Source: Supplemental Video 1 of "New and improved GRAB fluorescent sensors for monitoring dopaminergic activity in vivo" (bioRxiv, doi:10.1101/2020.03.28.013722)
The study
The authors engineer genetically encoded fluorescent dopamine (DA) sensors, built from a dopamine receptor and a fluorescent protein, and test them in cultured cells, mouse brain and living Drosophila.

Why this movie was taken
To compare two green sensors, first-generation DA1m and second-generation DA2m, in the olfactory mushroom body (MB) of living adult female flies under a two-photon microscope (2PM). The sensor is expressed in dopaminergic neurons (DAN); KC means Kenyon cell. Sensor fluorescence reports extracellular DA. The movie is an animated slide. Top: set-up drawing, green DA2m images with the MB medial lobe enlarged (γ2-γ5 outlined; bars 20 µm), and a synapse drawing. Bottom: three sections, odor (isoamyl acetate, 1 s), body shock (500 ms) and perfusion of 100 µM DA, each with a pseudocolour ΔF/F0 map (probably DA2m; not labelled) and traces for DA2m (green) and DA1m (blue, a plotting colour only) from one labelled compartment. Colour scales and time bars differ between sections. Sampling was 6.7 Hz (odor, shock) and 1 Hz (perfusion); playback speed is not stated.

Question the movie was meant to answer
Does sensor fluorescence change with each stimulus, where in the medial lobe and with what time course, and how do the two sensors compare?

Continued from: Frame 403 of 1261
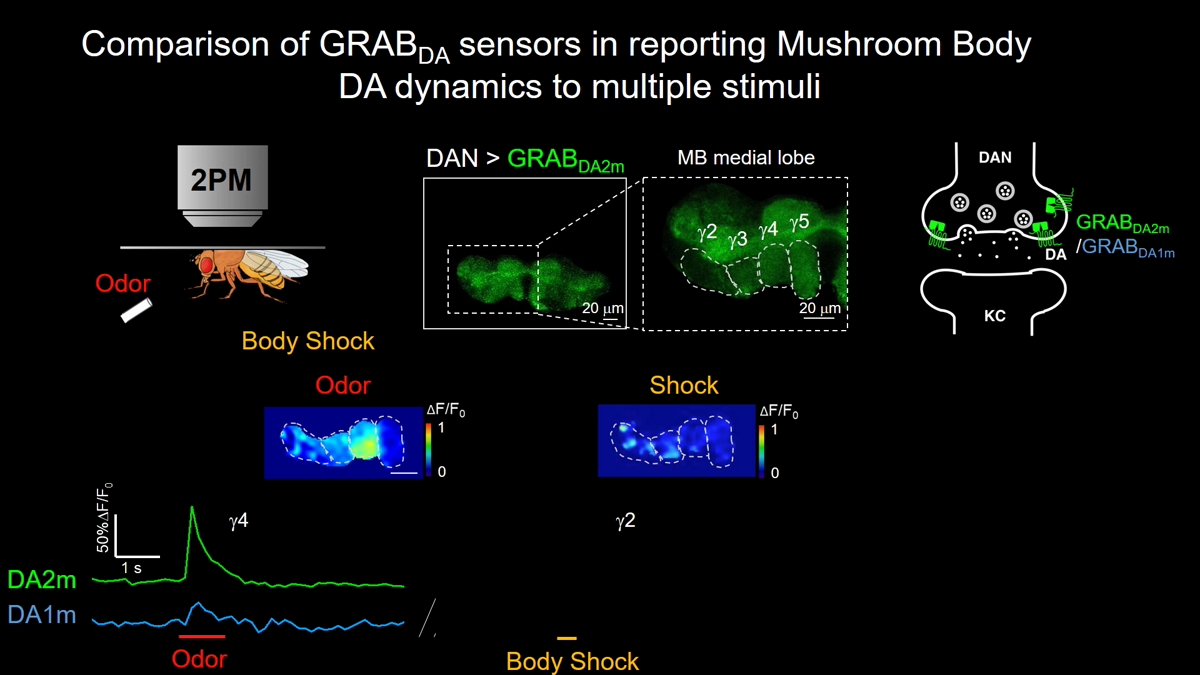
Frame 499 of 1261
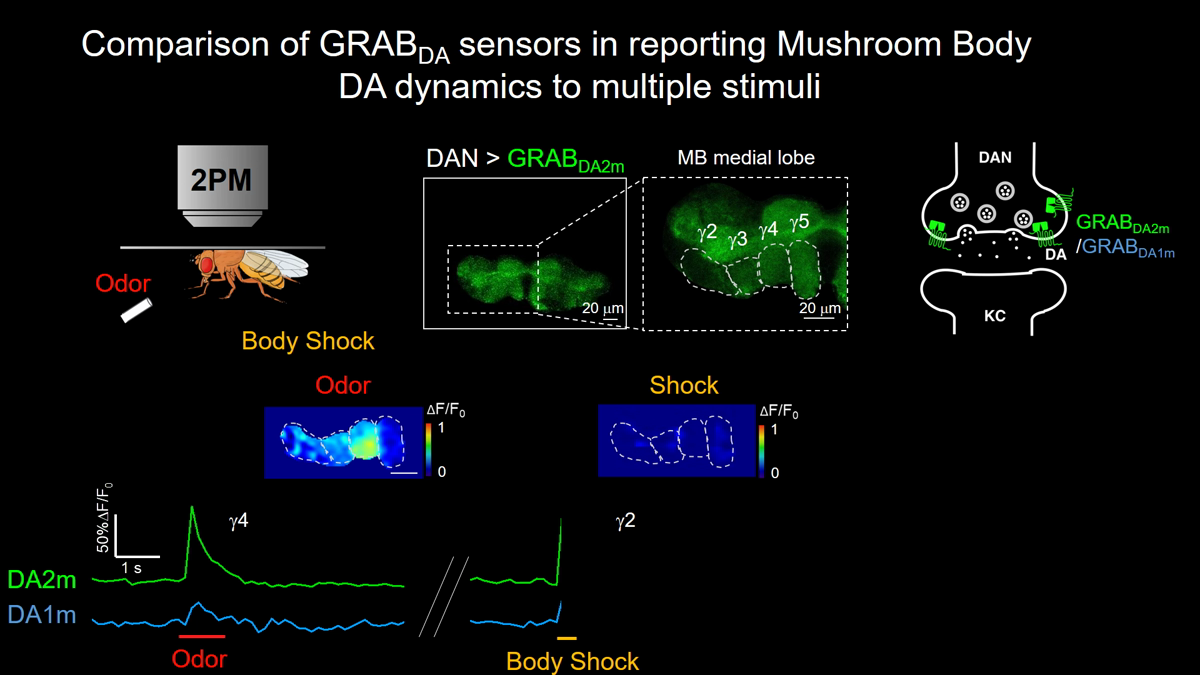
Body shock makes dopaminergic terminals in γ2 release dopamine almost immediately. After about 2 s of flat trace, DA2m has climbed roughly 65% ΔF/F0 and DA1m about 20% within one sample of shock onset, with both still rising. From other work, PPL1 neurons supplying γ2 are excited by shock, so this is probably the punishment signal reaching Kenyon-cell axons. The fly may also jerk, but movement alone should not favour DA2m so strongly; the roughly threefold gap fits dopamine binding. γ2 in the map is still near baseline, so the map trails the trace by about one sample.

Before the shock traces began, signal briefly rose in γ3 and γ4, to about 0.25 on average and 0.4 in patches, with scattered patches in γ2. It faded within about 1.3 s, leaving the lobe quiet well before the shock. The odor recording opened in much the same way. Two recordings that both begin with a fading rise make a chance movement burst less likely than something tied to the start of imaging, such as terminals reacting to the laser or tissue and sensor settling. Here γ4 took part, so the effect is not confined to γ2 and γ3.

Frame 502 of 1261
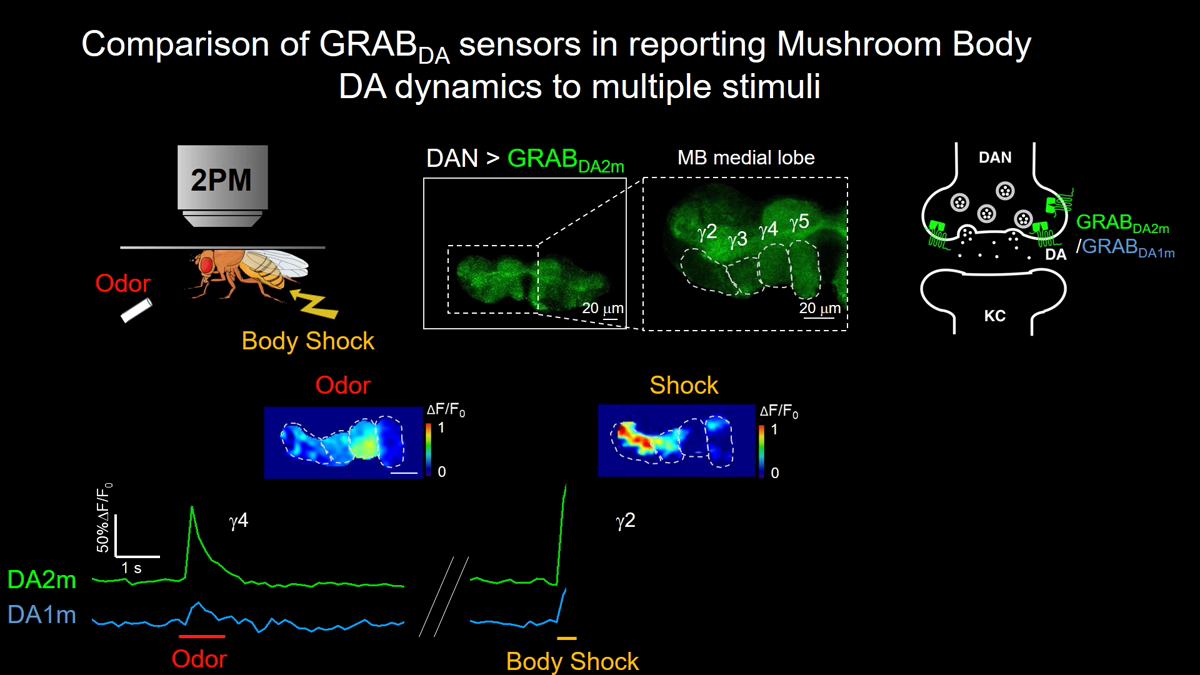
Shock drives dopamine release mainly in γ2 and into γ3, compartments that PPL1 and PAM neurons supply and that punishment tends to recruit. By about 0.2 s after onset, DA2m in γ2 has reached roughly 110% ΔF/F0 and DA1m roughly 40%. The map has now caught up: a band along γ2 reaches the top of its scale and continues into γ3, at about 0.3 on average and 0.7 at its brightest, while γ4 and most of γ5 stay low. Shock thus recruits a different balance of terminals from odor, which drove γ4 strongly first and γ2 and γ3 with it; strong γ2 drive by shock also matches dopaminergic-neuron calcium imaging (PMC5476701). γ3's signal could be its own release or spillover from γ2.

The band is off-centre. γ2's lower margin stays near baseline, signal crosses its upper outline, and γ5's upper edge is faintly raised. A shock-induced jerk shifting the tissue could do this, so the fine pattern within γ2 should not be read as local release sites. The sensors' gap, nearly threefold, still supports dopamine as the main source.

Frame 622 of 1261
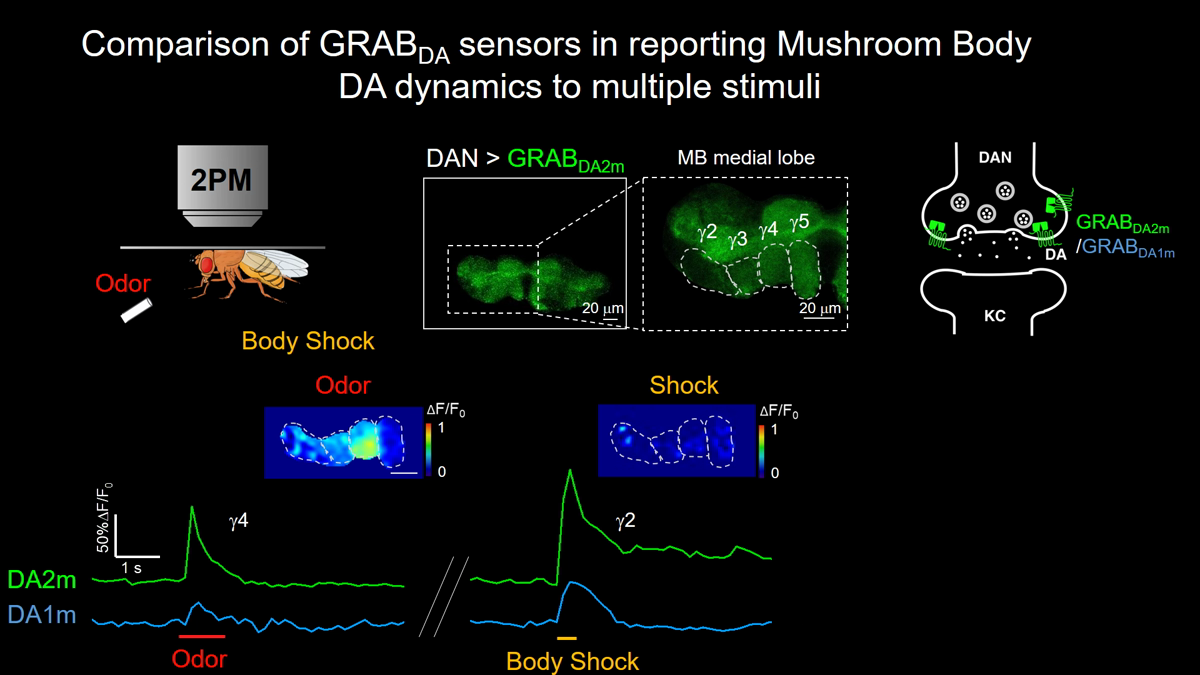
Shock-evoked dopamine in γ2 peaks early and mostly clears within about 1.5 s. DA2m reaches roughly 130% ΔF/F0 and DA1m about 48%, both near 0.3 s and so within the 500 ms shock; release therefore probably peaks early, with reuptake and diffusion soon overtaking it. In the map γ3 has faded by about 0.9 s, whereas γ2 stays patchily raised to about 1.5 s, with one brief recovery near 1 s. A longer γ2 signal favours it as the main site of release. The remaining band lies mostly inside the outline, consistent with a brief jerk having caused the earlier offset.

The tails differ. DA1m returns to baseline roughly a second after its peak, but DA2m is still near 35-40% from 1.5 to 2.8 s, drifts to about 28%, shows a bump back to 40% near 4 s, and ends close to 26% almost 5 s after onset. Lingering low dopamine that only DA2m detects is possible. Slow unbinding alone is unlikely, because its half-time in cultured cells is 1.3 s (PMC7672611) and DA2m recovered fully after odor. However, the map shows only changing spots by then, so a lasting tissue shift, or traces averaged across different flies, could explain the tail. Persistent release is not established.

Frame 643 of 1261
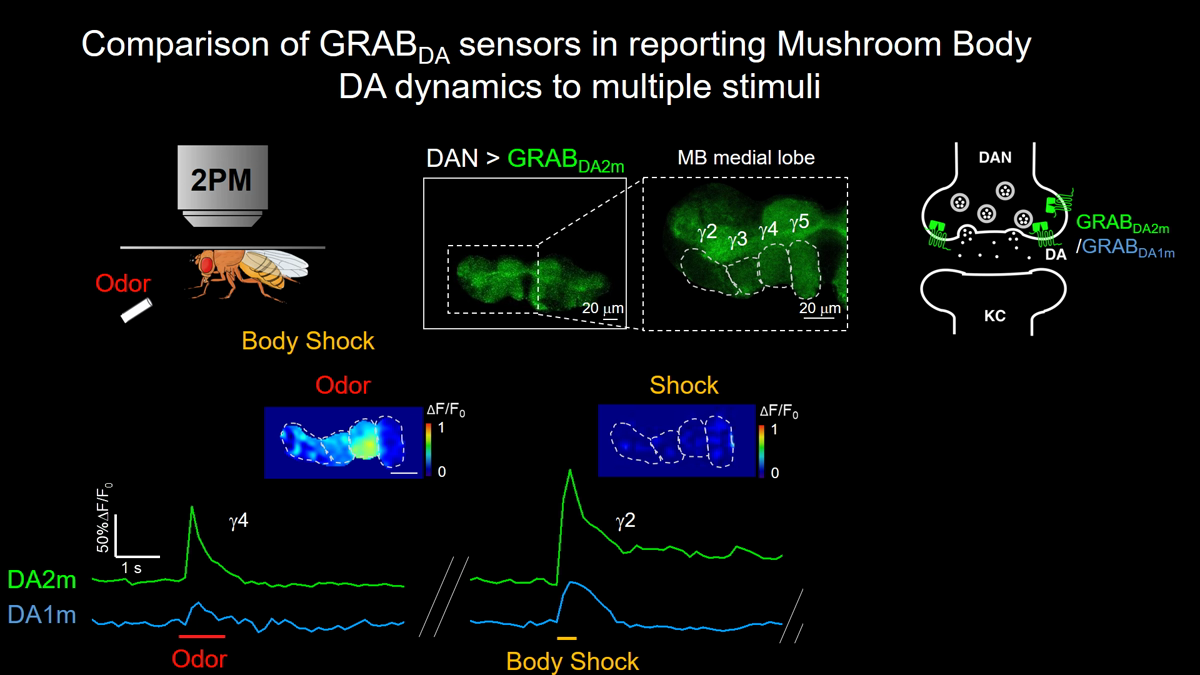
Dopamine in γ2 shows no new release as the shock recording ends about 5 s after onset. DA1m is at baseline, while DA2m ends near 27% ΔF/F0, below the 35-40% it held in the first seconds after the pulse, so its tail has drifted down slowly rather than staying level.

The map now weighs against reading that tail as persistent release in this fly. A compartment-wide rise of 25% should tint all of γ2, yet it averages close to zero, with only faint spots that move between samples. Similar faint spots appear in γ3 to γ5, and a thin raised line along γ5's medial edge is more likely slight tissue movement than release there. The DA2m trace therefore probably includes other flies or trials, some perhaps with γ2 neurons kept active by post-shock struggling, or a baseline shift after the jerk.

The firmer finding is the brief pulse: terminals signal the shock's arrival, then γ2 largely clears. Perfused dopamine has yet to be shown.

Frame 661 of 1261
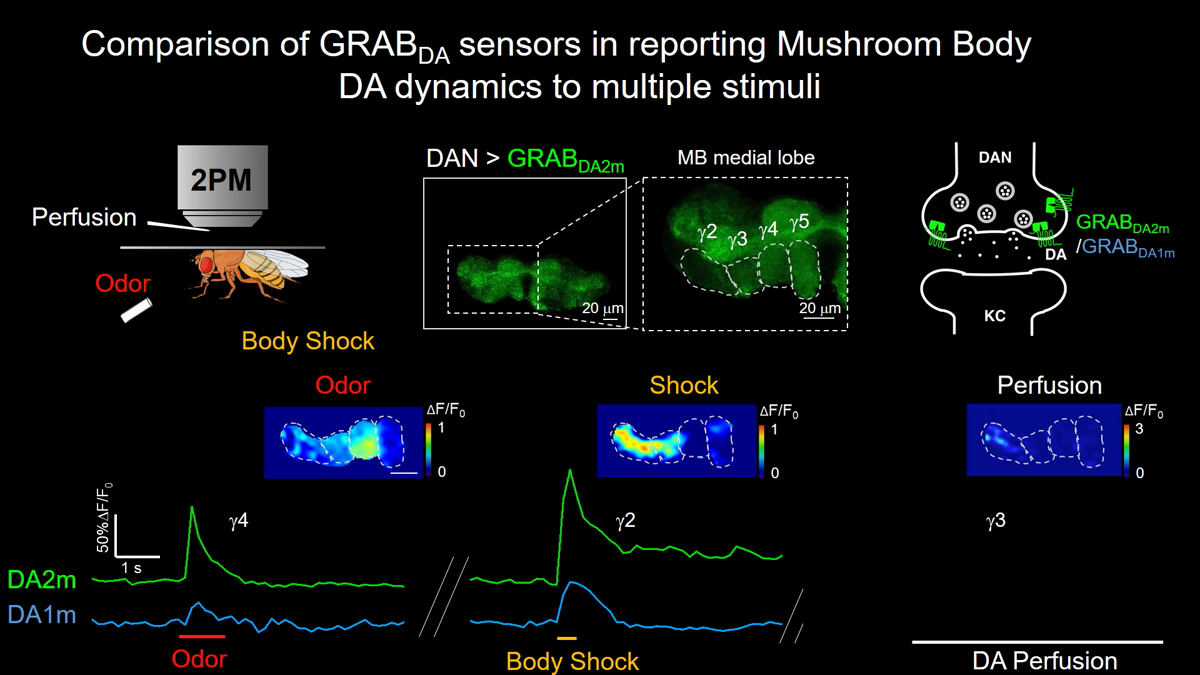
Perfusion now tests the sensors without relying on the fly's circuits to release dopamine, with γ3 chosen for comparison. Before any trace has started, γ3 to γ5 are near baseline, while γ2 holds a patch at roughly 1 ΔF/F0 on a scale that now runs to 3. Bath dopamine diffusing in should not stay confined to part of one compartment. All three recordings have now opened with raised γ2 signal, so an effect of imaging starting, or movement over γ2's dim baseline, is more likely than arriving drug; spontaneous γ2 release remains possible. γ3's quiet start gives a clean reference.

The shock map again shows its response although the trace ended without a second rise, so this is probably a held image, as after odor. γ2 and γ3 share a nearly continuous band, averaging about 0.4 and 0.35 ΔF/F0, while γ4 and γ5 stay low. γ3 is thus raised almost as much as γ2, which favours release from its own terminals over spillover alone. No perfusion response is shown yet.

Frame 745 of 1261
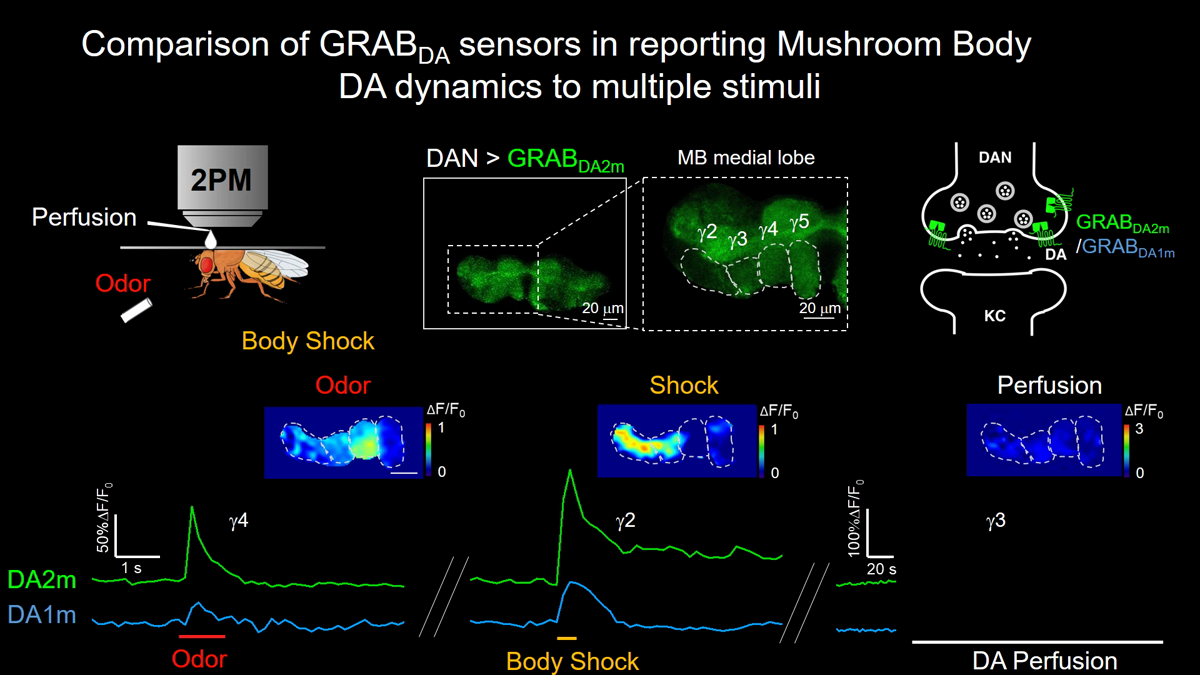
Dopamine in γ3 stays steady before the drug arrives. For about 40 s of trace, DA2m and DA1m wander by no more than roughly 10% ΔF/F0, so neither sensor shows sustained release that would complicate the test. The trace still ends some 12 s short of the perfusion bar, although the drop now drawn signals that delivery is about to begin.

γ2's opening patch vanished as soon as the map began to move, and later spots appeared in different places within it. This weighs against early drug entry at the start and favours a start-up effect followed by noise or slight movement over γ2's dim baseline, though brief local release remains possible.

The latest map differs: weak signal, averaging about 0.2 in γ2 to γ4 and 0.1 in γ5, with patches to 0.4, spreads through all four compartments. Bath dopamine should raise all compartments together because it bypasses their separate inputs, so this could be its first arrival, with the map running ahead of the flat γ3 trace. One sample could equally be a shared baseline fluctuation; only a continued rise would establish a drug response.

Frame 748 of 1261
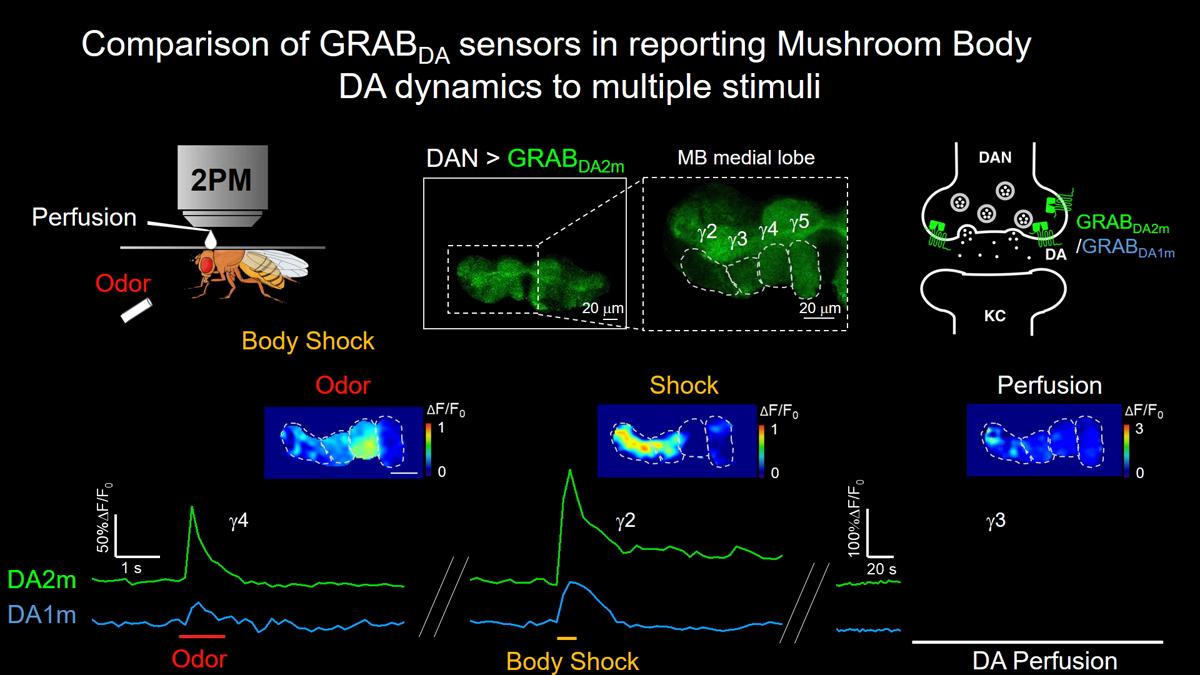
Perfused dopamine now appears to be entering the lobe. Over about three seconds the signal has risen in every compartment at once, from about 0.2 to 0.5 ΔF/F0 in γ2, 0.25 to 0.45 in γ3, 0.2 to 0.4 in γ4 and 0.1 to 0.3 in γ5. The separate circuits that drive these terminals recruited different compartments with odor and shock, so a shared, growing rise is what drug diffusing through the tissue should produce, and it makes a chance baseline fluctuation less likely. γ2 also has two patches, near 1-1.3, one toward its outer end and one beside γ3; its dim baseline probably exaggerates them.

The γ3 traces do not show this yet: both sensors remain within about 10% of baseline and end about 9 s before the perfusion bar. The map therefore seems to run roughly ten seconds ahead of the traces, either because it comes from a separate trial or fly or because the two are aligned differently. Continued filling would confirm the drug response.

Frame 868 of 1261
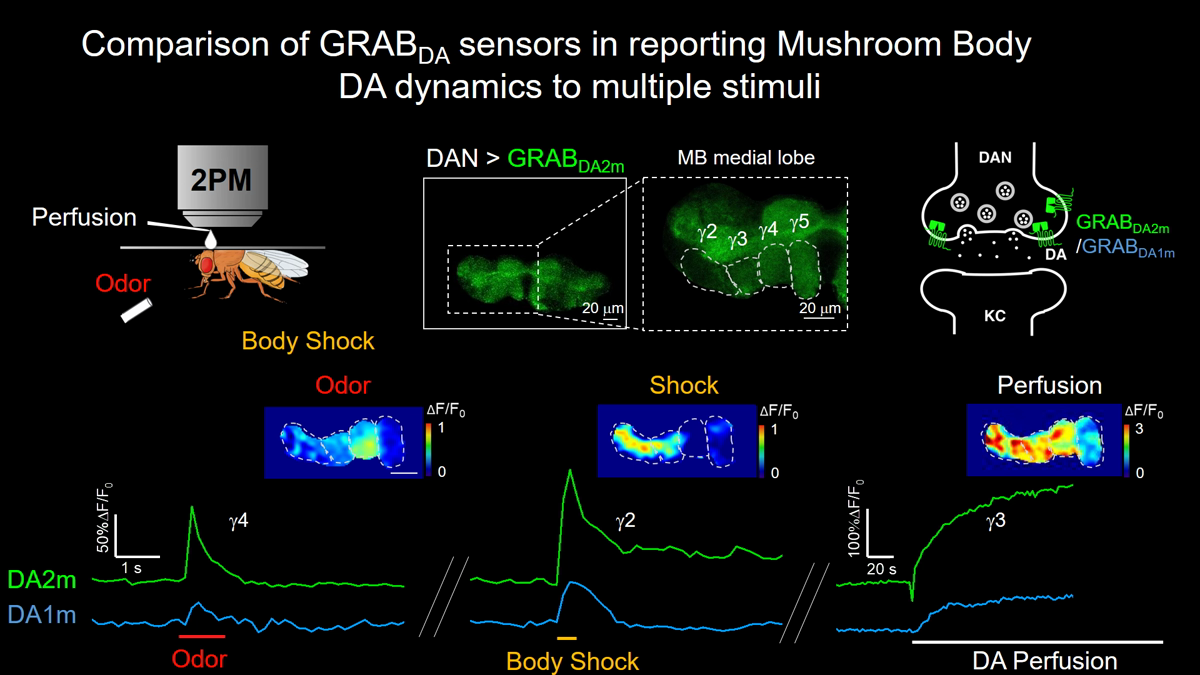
Bath dopamine now floods the lobe, and terminals in all four compartments brighten together, unlike the patterned responses to odor and shock. After about two minutes γ2 to γ4 average near 2 ΔF/F0, with patches at or above 3, and γ5 stays near 1. γ5 can therefore report dopamine, so its near-silence to odor and shock probably reflects little release.

In γ3, DA2m gains about half its rise within 15-17 s, then creeps toward roughly 200%; γ3 in the map takes about as long. These sensors brighten within about 0.1 s of dopamine in cultured cells (PMC7672611), so diffusion, with transporters removing some dopamine, probably sets this pace. Continuous supply prevents the clearance seen after each pulse. The sharp dip at onset is probably the drop disturbing tissue or focus.

DA1m reaches only about 70%. 100 µM is far above either sensor's half-maximal concentration, about 0.1 µM in cultured cells (PMC7672611), so this threefold gap supports DA2m's greater maximal brightening over a difference in affinity. γ5 levelled within about half a minute, so slow drug entry does not explain its lower signal. Its higher resting brightness may explain part of it; dopamine already bound at rest could add to this, but was not measured.

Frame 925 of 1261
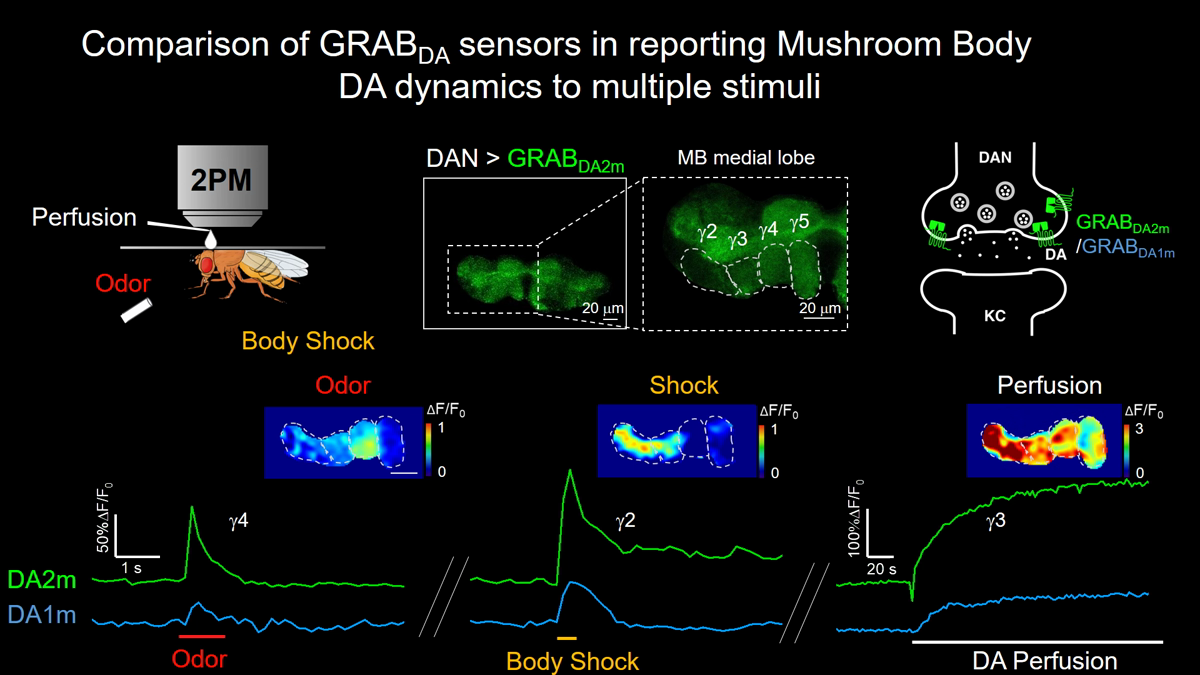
Dopamine supply and removal in γ3 now come close to balance, or the sensors near saturation. Over almost another minute of perfusion, DA2m gains only a few percent and levels near 200-205% ΔF/F0, while DA1m stays near 70-75%. Neither sensor declines over roughly 2.8 minutes, unlike the pulses after odor and shock. Continued dopamine therefore keeps the sensors bright, with no obvious desensitization or loss from the membrane. The threefold gap also persists at plateau, so it is not simply a slower DA1m response.

The map fluctuated within its earlier range, with γ5 still near 0.9, then jumped in a single step: γ2 now exceeds the scale top of 3 over much of its area, γ3 and γ4 average about 2.5, and γ5 about 1.8. The γ3 traces show no matching rise and have reached their end, so this is probably a held response image, as after odor and shock, rather than a second wave of dopamine. Because γ5 was half as bright a moment earlier, the held image may come from another trial or a different averaging, and the size of γ5's response is uncertain; in both versions it is the weakest compartment.

